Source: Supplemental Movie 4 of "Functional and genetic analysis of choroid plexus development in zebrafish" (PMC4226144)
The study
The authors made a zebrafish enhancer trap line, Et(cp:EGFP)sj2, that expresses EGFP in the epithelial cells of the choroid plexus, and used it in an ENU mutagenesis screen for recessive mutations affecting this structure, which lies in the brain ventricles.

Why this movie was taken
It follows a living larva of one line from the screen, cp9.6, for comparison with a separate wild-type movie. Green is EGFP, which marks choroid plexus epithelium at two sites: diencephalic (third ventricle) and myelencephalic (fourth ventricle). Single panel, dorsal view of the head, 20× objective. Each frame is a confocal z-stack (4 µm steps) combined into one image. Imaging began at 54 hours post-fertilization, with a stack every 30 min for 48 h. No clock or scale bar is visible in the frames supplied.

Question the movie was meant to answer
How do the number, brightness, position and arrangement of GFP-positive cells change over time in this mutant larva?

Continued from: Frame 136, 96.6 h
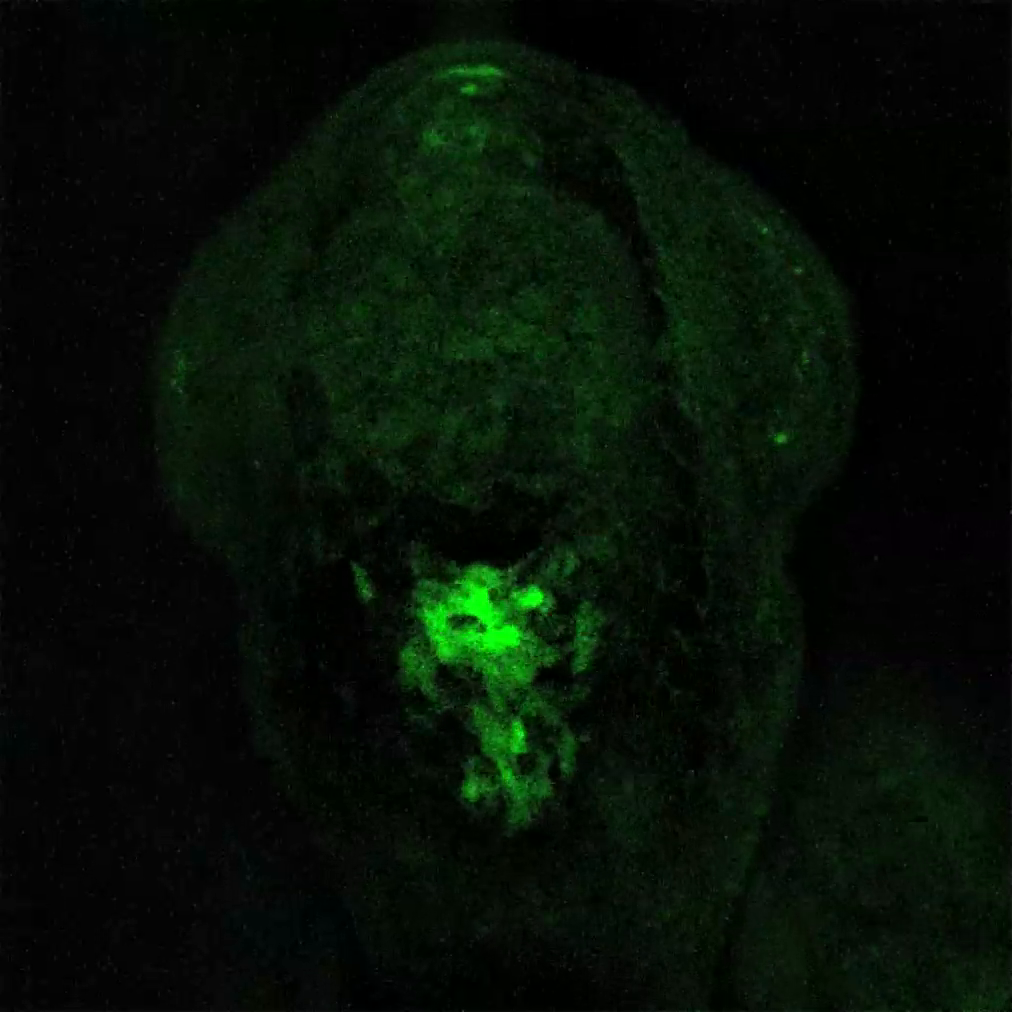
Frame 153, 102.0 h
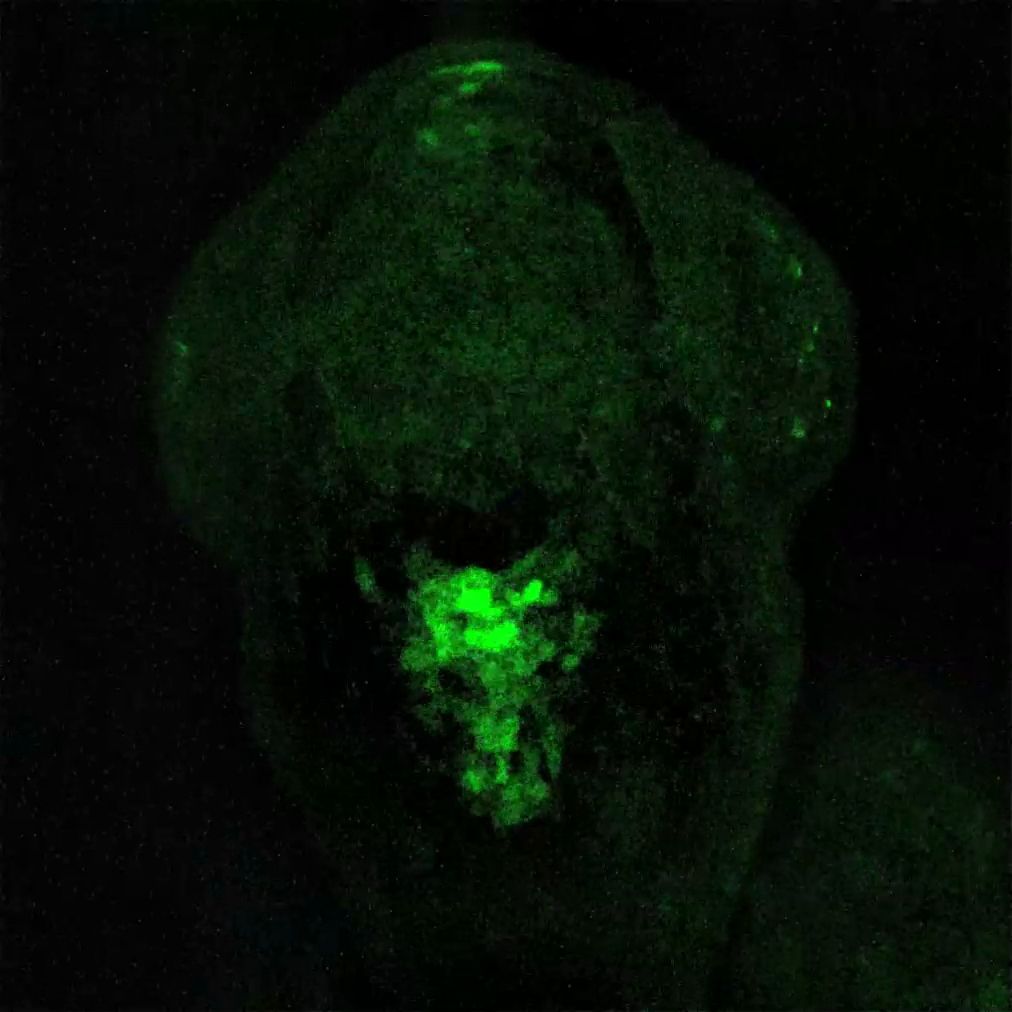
The myelencephalic epithelium is filling in as a continuous sheet, but its condensation into one core is not holding. The enclosed gap does not close: it widens briefly near 98 h, then shrinks to a small round spot that is still clearly darker than its borders at 102 h. The bright bridge beside it fades partly, leaving a front block and a rear transverse bar joined by weaker epithelium. Cell rearrangement or folding could separate them, so the single mass at 96.6 h was not a stable endpoint.

The knot across the midline stretches obliquely again without joining. An elongated flanking group on that side shortens and breaks up, leaving a small rounded clump. In the trailing column, a narrow bright streak broadens into a block by about 98.5 h, and fainter cells link it more continuously to the core. At the front, the probable diencephalic strip brightens further but stays thin, while the spots behind it barely change.

Over 48 h the larva therefore gained reporter signal and connections between groups, and its plexus narrowed, but it ended as a long tapering sheet. The study's wild-type plexus is about half as long relative to head width at this age, because its rear part drew in. That favours impaired or slow assembly, mainly along the head-to-tail axis, over failed specification, with one larva of each kind and head tilt as limits.

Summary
The choroid plexus epithelium secretes cerebrospinal fluid and forms the blood-CSF barrier, so its cells must both acquire their identity and assemble into a coherent tissue. In this presumed cp9.6 larva, EGFP reports the first step and its distribution shows the second. At 54 h, a few faint groups lie scattered over the hindbrain roof. By 66 h they have brightened and a weak band links them across the midline, leaving an unlabelled space. Around 78 h, the groups broaden and border cells crowd that space. Between 84 and 97 h, bridges join the groups, one front group merges with its neighbours, the front of the field narrows, and the trailing cells become a fuller column, probably through cell packing or roof folding as well as reporter accumulation. This core partly separates again, and at 102 h bright blocks sit within a dimmer, tapering sheet. At the front of the head, an early ring is probably the pineal organ; the probable diencephalic plexus appears ahead of it only from about 75 h and brightens into thin bands. Reporter identity persists while assembly proceeds slowly and unevenly.

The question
The movie answers this partly. Detectable EGFP-positive cells increase from a few groups at 54 h to a broad population at 102 h, but division, recruitment and cells crossing the detection threshold cannot be separated. Brightness rises greatly in the myelencephalic plexus, until its brightest parts saturate, and clearly but less in the late diencephalic bands; the ring behind them stays nearly constant after an imaging step at 57 h. Labelled cells stay over the hindbrain roof. The front of their field narrows from about a fifth of the head's width at 72 h to about a sixth at 102 h, mostly between 84 and 97 h, while the trailing end hardly moves. Their arrangement changes from scattered groups to an open network (66.3 h), a connected mass with gaps (90.6 h) and a tapering sheet (102 h). The study's wild-type larva already has a broad field of many labelled cells at 54 h, reaches a similar final width by about 72 h, shortens to about half this larva's final length, and forms a solid diencephalic cluster in front of a similar ring. Assembly here therefore looks late and incomplete, but display settings and head angle differ, and one larva of each kind cannot establish a mutant phenotype.

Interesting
First, the unlabelled space becomes bordered and shrinks several-fold from 72 h, yet a small dark spot remains at 102 h. It could be a vessel, a fold or unlabelled roof cells; in earlier work the dorsal longitudinal vein forks just inside the plexus margin (PMC2528000). Its persistence is clear, its identity uncertain. Imaging with an endothelial reporter and a membrane marker, including side views, would distinguish these.

Second, very bright blocks sit beside dim epithelium at 102 h, and the two sides differ. This could reflect uneven maturation, cell stacking or mosaic enhancer activity. The heterogeneity is clear, though saturation and projection could exaggerate it; the cause is a guess. Single-cell tracking through unprojected stacks, with a tight-junction stain such as ZO-1, would test it.

Third, an isolated labelled element beside the front of the plexus is faintly visible from about 84 to 86 h, brightens, drifts slightly inward and tailward, and is elongated at 102 h. It may be a stranded or late-arriving epithelial cell or another cell type; I have low confidence in any of these. Photoconversion lineage tracing and epithelial, meningeal and vascular markers in mutants and wild-type siblings would help.

